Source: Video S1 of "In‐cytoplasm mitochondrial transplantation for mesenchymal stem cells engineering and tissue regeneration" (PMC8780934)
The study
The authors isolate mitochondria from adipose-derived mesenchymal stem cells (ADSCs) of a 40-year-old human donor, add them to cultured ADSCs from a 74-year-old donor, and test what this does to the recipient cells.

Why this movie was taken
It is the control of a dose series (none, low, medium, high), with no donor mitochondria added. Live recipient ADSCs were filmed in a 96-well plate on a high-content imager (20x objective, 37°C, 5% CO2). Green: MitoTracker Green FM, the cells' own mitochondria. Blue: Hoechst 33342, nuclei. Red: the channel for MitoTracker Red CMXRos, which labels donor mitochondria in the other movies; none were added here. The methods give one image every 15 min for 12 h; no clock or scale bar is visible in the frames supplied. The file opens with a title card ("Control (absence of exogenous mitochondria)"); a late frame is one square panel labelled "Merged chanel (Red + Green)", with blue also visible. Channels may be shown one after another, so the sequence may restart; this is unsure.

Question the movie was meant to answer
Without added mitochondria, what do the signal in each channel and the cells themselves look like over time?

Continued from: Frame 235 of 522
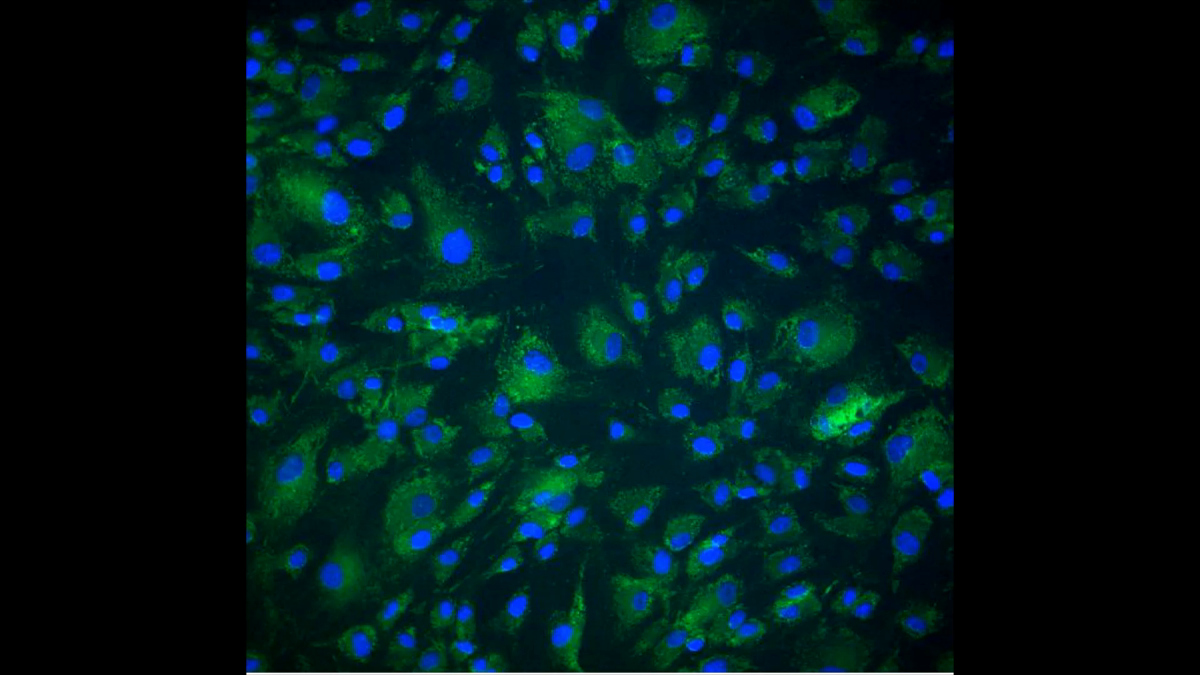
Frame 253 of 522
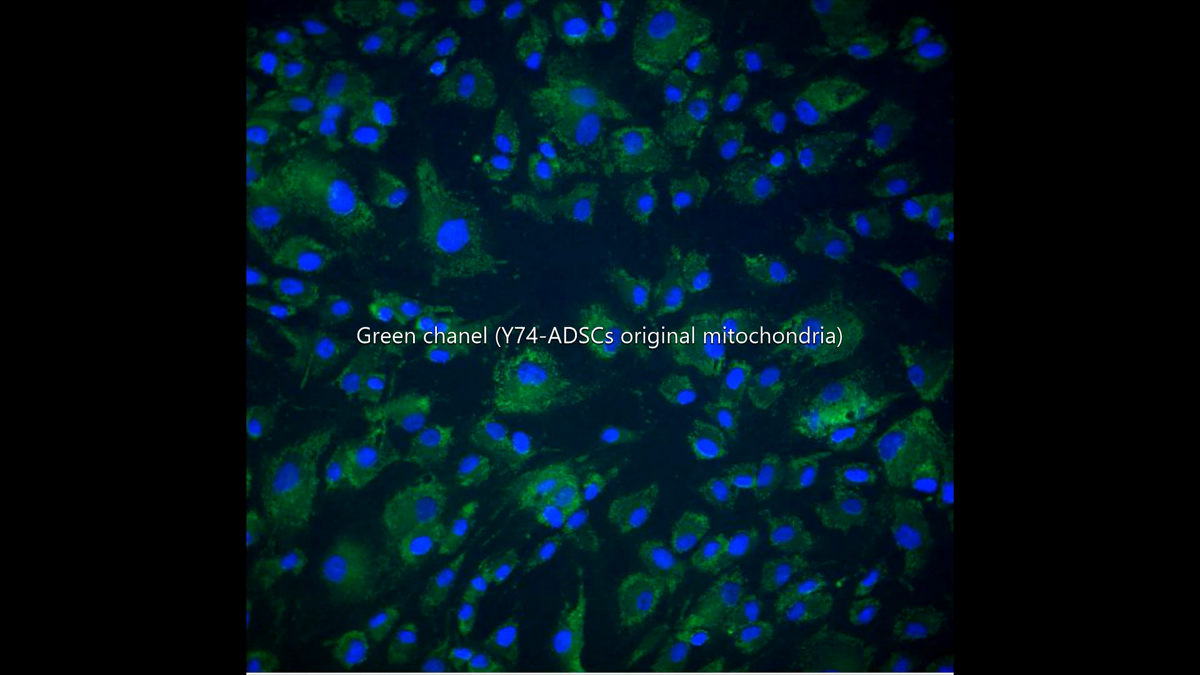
The aged ADSCs keep crawling with their mitochondria in place, while a diffuse MitoTracker Green haze fades across the whole field. Mean signal falls by about a fifth and cell-free gaps lose about a third, but the granules keep their contrast against the local background. The loss is therefore mainly of free, extracellular or out-of-focus dye, or of cytosolic dye, probably by bleaching or depletion, rather than of stained mitochondria; this fits poorly with mitophagy or widespread depolarisation. The caption confirms this is the cells' own mitochondrial channel.

Organelle distribution survives the dimming. The cell with the largest nucleus keeps granules out to the tip of its long extension, so its mitochondria have not collapsed around the nucleus. As haze clears, the central cell shows a more even granular ring. The hazy nuclear group loses most of its compact brightness and shows dark holes, perhaps vacuoles or a thick, damaged cell spreading.

The touching trio loosens again, supporting the restart. One nucleus among the upper cells shrinks by about a fifth and rounds with a bright rim of MitoTracker Green. This is probably a cell rounding up; early mitosis or apoptosis is possible, but no daughters are visible.

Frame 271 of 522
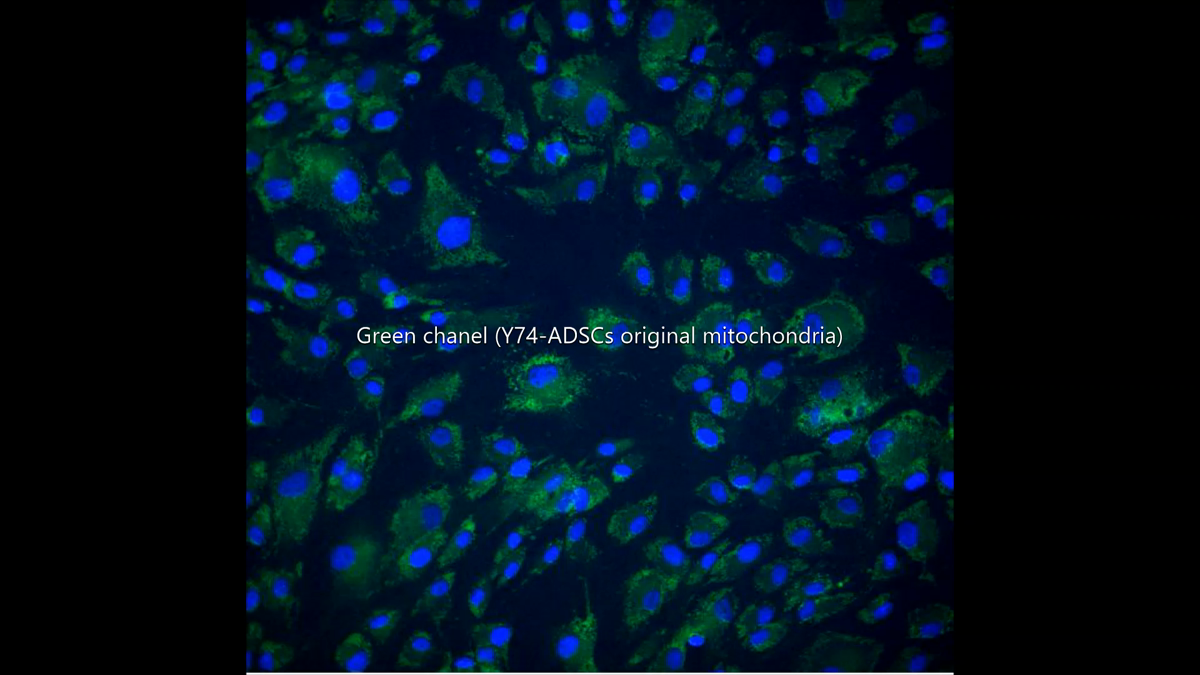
The aged ADSCs keep crawling, and each carries its mitochondria along as its shape changes, so organelle transport and migration stay coupled. Between the two largest-nucleus cells and the central cluster, a spindle-shaped cell keeps a dense MitoTracker Green cap beside its nucleus as it moves apart from close neighbours. The cell with the largest nucleus becomes more triangular, with its long extension broader, yet granules still fill it to the edges, which probably reflects a shift in adhesion and actomyosin tension rather than mitochondrial collapse.

Among the upper cells, two pairs of nuclei slide together while another pair moves apart. Signal brightens where the approaching cells meet, probably because they stack in depth, so it is not evidence of mitochondrial gain or transfer.

The small bright nucleus travels about two of its own lengths, staying round and single. With no daughters or fragments, normal mitosis looks less likely; a pyknotic or rounded cell is possible. The diffuse haze keeps falling, mean signal by nearly another fifth, and most strongly between cells, while the granules hold their contrast. The hazy cell group keeps its dark hole.

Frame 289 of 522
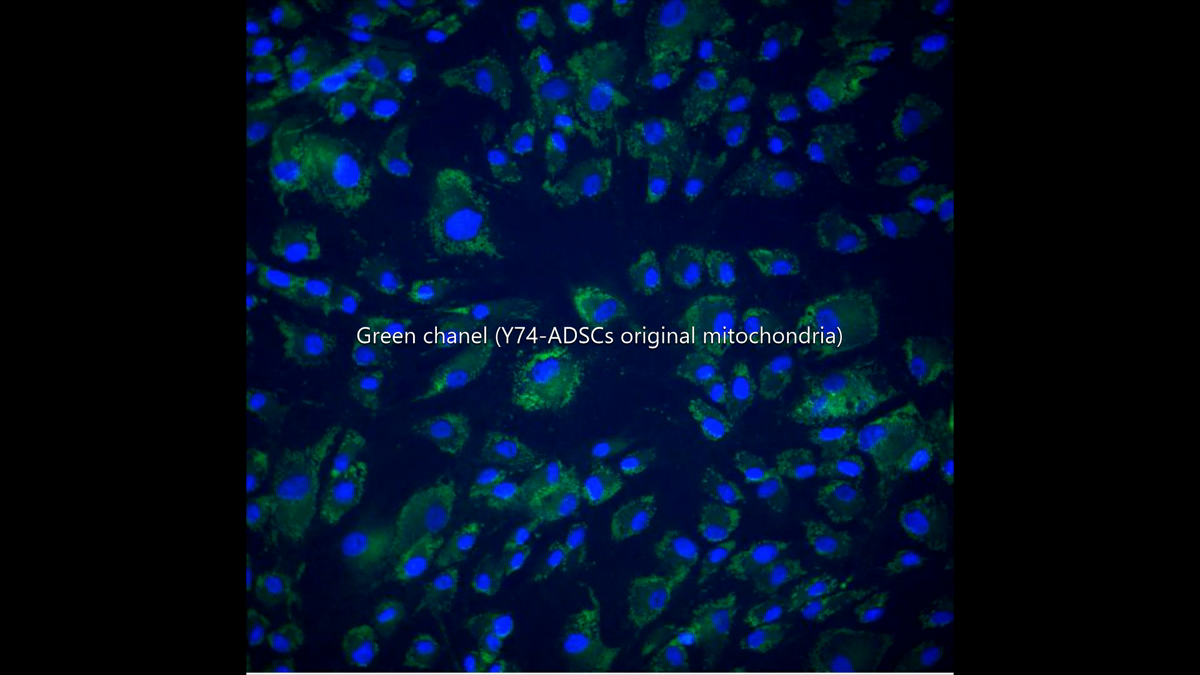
The aged ADSCs keep crawling, and their mitochondria move with the cell body as they pull in extensions and cross neighbours. The cell with the largest nucleus draws its pointed extension into a blunt lobe while its nucleus shifts slightly. MitoTracker Green granules stay dense at the lobe's edge, so the cell is probably releasing adhesions and contracting its cortex, with its organelles packed into less space.

Of the small cells below it, one rounds its dense mitochondrial cap into a compact ring around the nucleus. Its neighbour moves away with bright signal trailing behind in a thin process, perhaps mitochondria in a rear not yet retracted.

The bright overlap among the upper cells fades as its nuclei slide apart, and an overlapping pair in the lower crowd also separates, which supports stacking rather than mitochondrial gain. The small bright nucleus enlarges again to about its starting size, still single, as its cell joins the upper group. It had probably rounded up briefly and is spreading again, which argues against both mitosis and a pyknotic, dying cell. In the hazy group the dark hole persists beside a separate, dim Hoechst-stained body. The hole itself holds neither MitoTracker Green nor Hoechst above background, which fits a vacuole better than a nucleus or a passing gap.

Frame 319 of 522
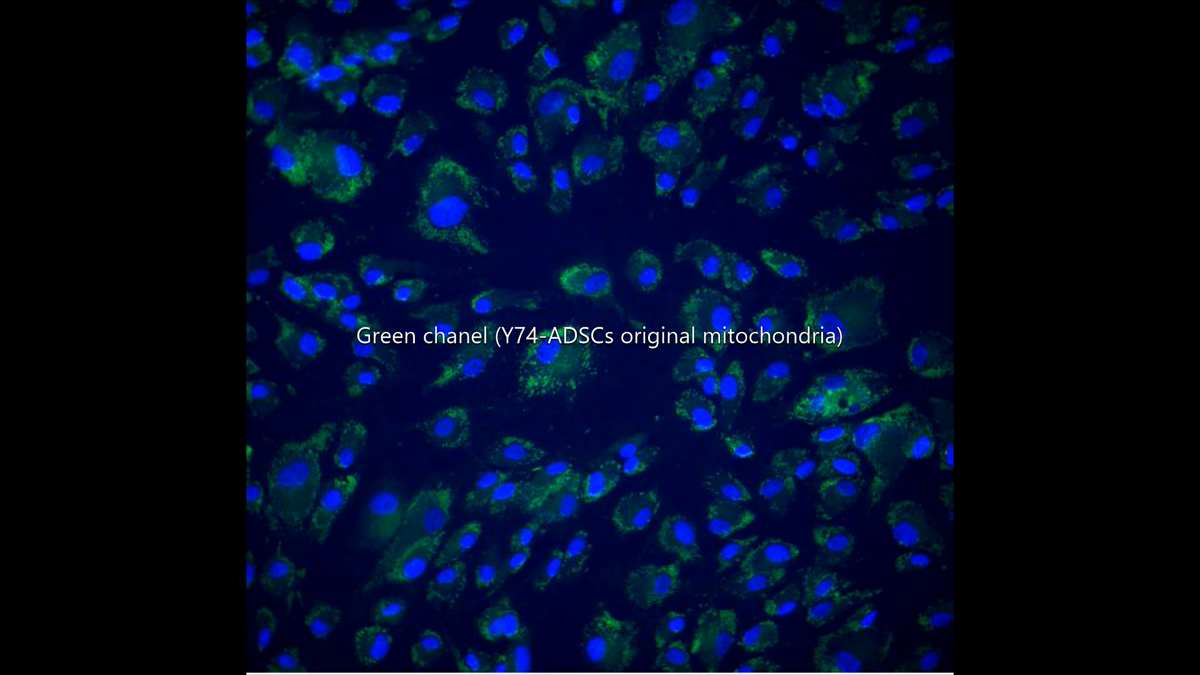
The aged ADSCs keep crawling by extending, following with the nucleus and retracting, and their mitochondria redistribute with each step. A slender cell among the upper cells pushes a process into the open gap, its nucleus follows by about two nuclear lengths, and the process then shortens. MitoTracker Green marks it only faintly, so few mitochondria have probably entered this thin extension.

The small cell that trailed bright signal pulls it into a compact cap against its nucleus, supporting the earlier reading of an unretracted rear. The central cell's nucleus becomes off-centre while granules fan to the opposite side, probably as microtubules and cell shape reorganise. The largest-nucleus cell broadens its blunt lobe and draws out its opposite corner, with granules still at its edges.

The hazy group keeps its Hoechst-free dark hole next to the dim Hoechst-stained body, and the two shift together with the surrounding granules, so both probably belong to one cell. Diffuse MitoTracker Green falls by another quarter while the granules hardly dim, so the stained organelles are outlasting the haze. I see no convincing division.

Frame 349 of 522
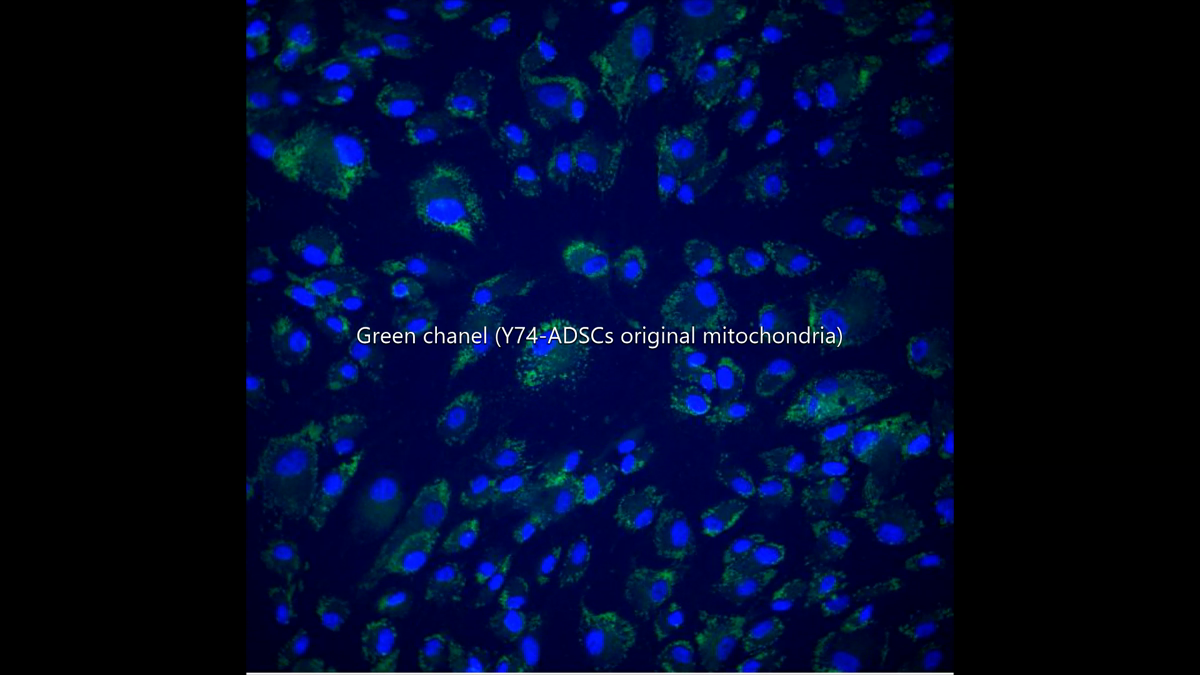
The aged ADSCs keep crawling, and this interval shows nucleus and mitochondria moving out of step within a cell. A small cell below the one with the largest nucleus first holds a faint process, poor in mitochondria; its nucleus then advances into that process by about two nuclear lengths, leaving the dense MitoTracker Green cluster behind. Actomyosin and microtubule motors probably pull the nucleus forward before the organelles redistribute.

The largest-nucleus cell withdraws its drawn-out corner into a short, brighter wedge. Granules crowd there as the cytoplasm shrinks, so the brightening is better explained by packing than by new mitochondria. Among the upper cells, a large cell's nucleus moves forward ahead of a tapering, granule-bearing rear, and two smaller nuclei arrive side by side by migration, not division.

The blurred Hoechst patch in the crowded upper corner disappears as its nuclei separate, which fits cells stacked out of focus. The hazy cell group narrows but keeps a dark hole, favouring a vacuole. I see no convincing division or widespread mitochondrial collapse.

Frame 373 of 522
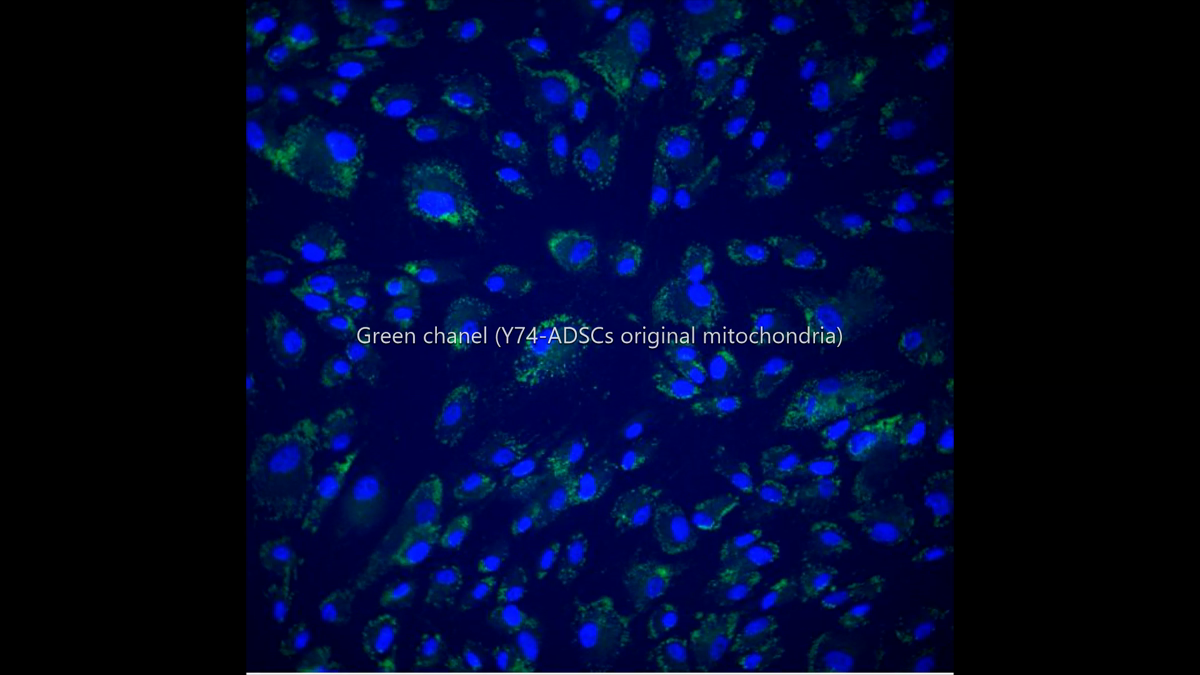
The aged ADSCs keep completing the crawling cycle, and this interval is dominated by retraction. Beside the central cell, a small cell pulls in the long, granule-lined process it held at first; its nucleus edges toward that side and the cell ends compact, with its mitochondria gathered there. Just below, a tapered neighbour keeps its tail through the first half, then loses it and rounds out, its granules now arranged around the nucleus. Both fit adhesion release followed by actomyosin contraction, with mitochondria drawn in with the cytoplasm.

The largest-nucleus cell likewise absorbs most of its bright wedge, leaving granules packed close to the nucleus, which supports packing over new mitochondria. Among the upper cells, one side-by-side pair of nuclei separates, while a small nucleus comes into contact with a larger one near the central cluster.

The hazy group's dark hole is smaller and lower in contrast but still present beside its Hoechst-stained body, so a lasting vacuole remains the better reading. MitoTracker Green still falls, by about a tenth, but the loss is slowing and the granules keep their contrast. I see no convincing division.

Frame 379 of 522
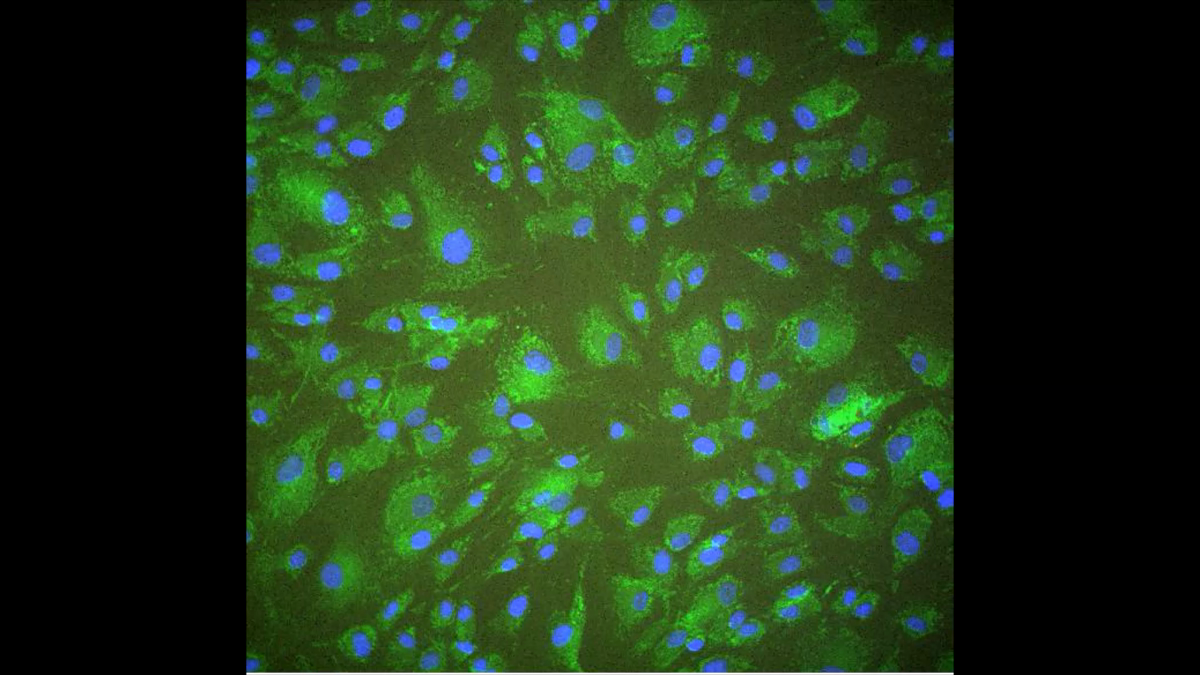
The aged ADSCs are back in their early, well-spread state. The last image is held unchanged, then the series restarts with all channels merged: the overlapping nuclear trio and the compact, bright hazy group return. The jump is therefore not sudden growth, spreading or mitochondrial gain.

It does set start against end. The cell with the largest nucleus begins broad, with a long pointed extension and MitoTracker Green through its cytoplasm, and ends as a compact oval with granules packed around the nucleus. Many neighbours likewise go from spread or spindle-shaped to smaller outlines, suggesting net retraction, perhaps from weakened adhesion or imaging stress, although fading dye and different display contrast could hide thin margins. Nuclei stay roughly as numerous, arguing against widespread death or rapid proliferation.

The added donor-channel signal looks like a diffuse haze extending across cell-free gaps, with no distinct cellular puncta, so it fits background rather than mitochondria.

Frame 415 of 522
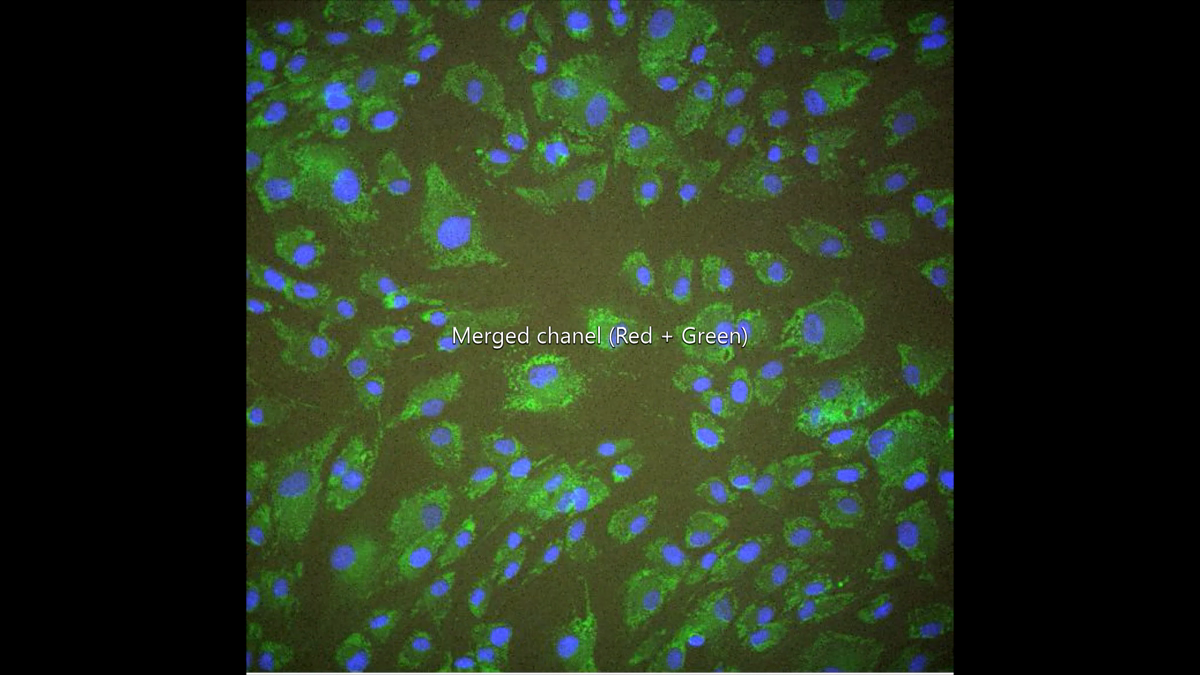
The aged ADSCs replay the early part of the series with all channels merged, so these movements support earlier readings rather than adding new events. Migration again outpaces any change in cell number: the nuclear trio strings out into separate cells, and near the largest-nucleus cell one pair of nuclei converges until they overlap while the pair beside it parts. The largest-nucleus cell turns its ragged outline into a cleaner triangle, its granules still reaching the edges.

The merge helps explain the dimming. In cell-free gaps the MitoTracker Green haze falls while the donor-channel haze rises, by about a quarter. Opposite changes in the same places cannot come from a general loss of lamp power or focus, and point to bleaching or depletion of free green dye, though display scaling could contribute. As the haze clears, granules stand out better, notably as a ring around the nucleus of the central cell, so mitochondria are retained.

I see at most a few isolated specks in the donor channel and no pattern filling the cytoplasm, consistent with autofluorescence or noise.

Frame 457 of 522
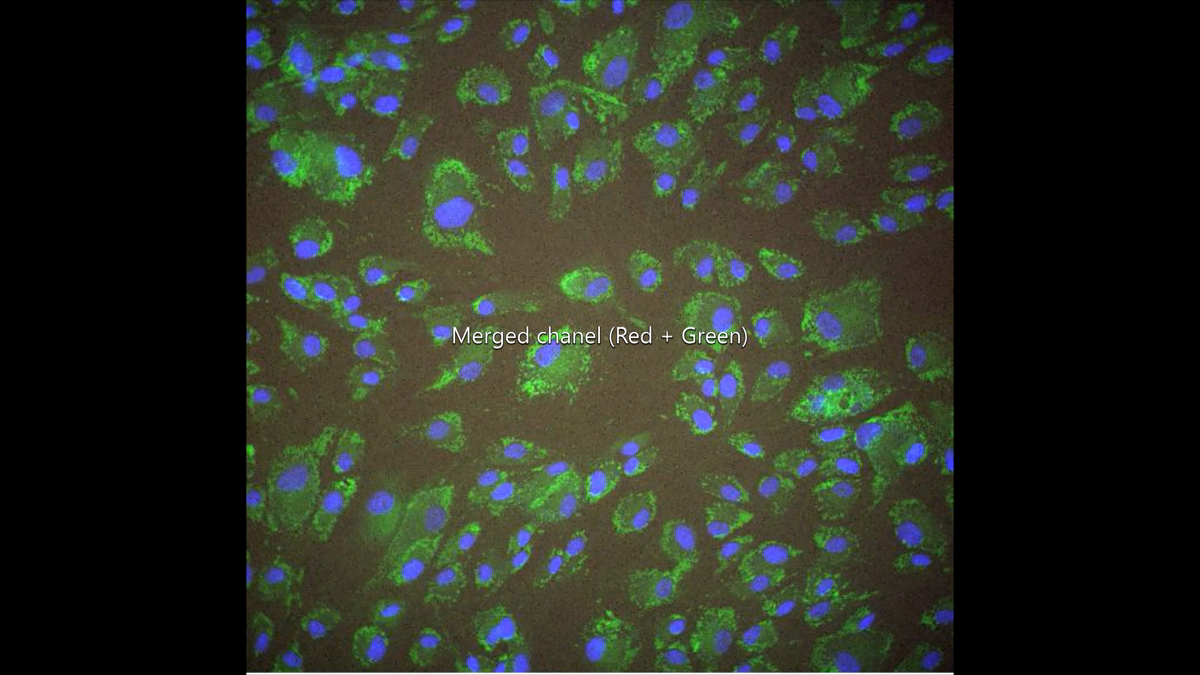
The aged ADSCs keep crawling in replay, and the merge shows how mitochondria are rearranged inside a retracting cell. The largest-nucleus cell draws its pointed extension into a blunt lobe while its nucleus stays almost in place. MitoTracker Green granules crowd along the cell margin, leaving a paler zone beside the nucleus. Cortical contraction probably packs them outward, although clearing dye haze also sharpens the pattern.

Above it, the converged pair of nuclei slides apart early, and one cell moves off as a slender spindle. The bright staining where they overlapped disappears with the separation, supporting stacking over mitochondrial transfer.

The hazy group gains a cleaner oval outline, and its dark spots turn out to be of two kinds. One holds dim Hoechst and excludes mitochondria, so it is probably a small nucleus or nuclear fragment; the other lacks both stains and is more likely a vacuole. With a round nucleus and a smeared Hoechst patch in the same outline, this is probably one large multinucleated cell or two tightly overlapped ones.

Green haze between cells continues to fade while donor-channel haze rises a little, without a mitochondrial pattern. Granules remain, so the stained organelles outlast the background, with no clear division.

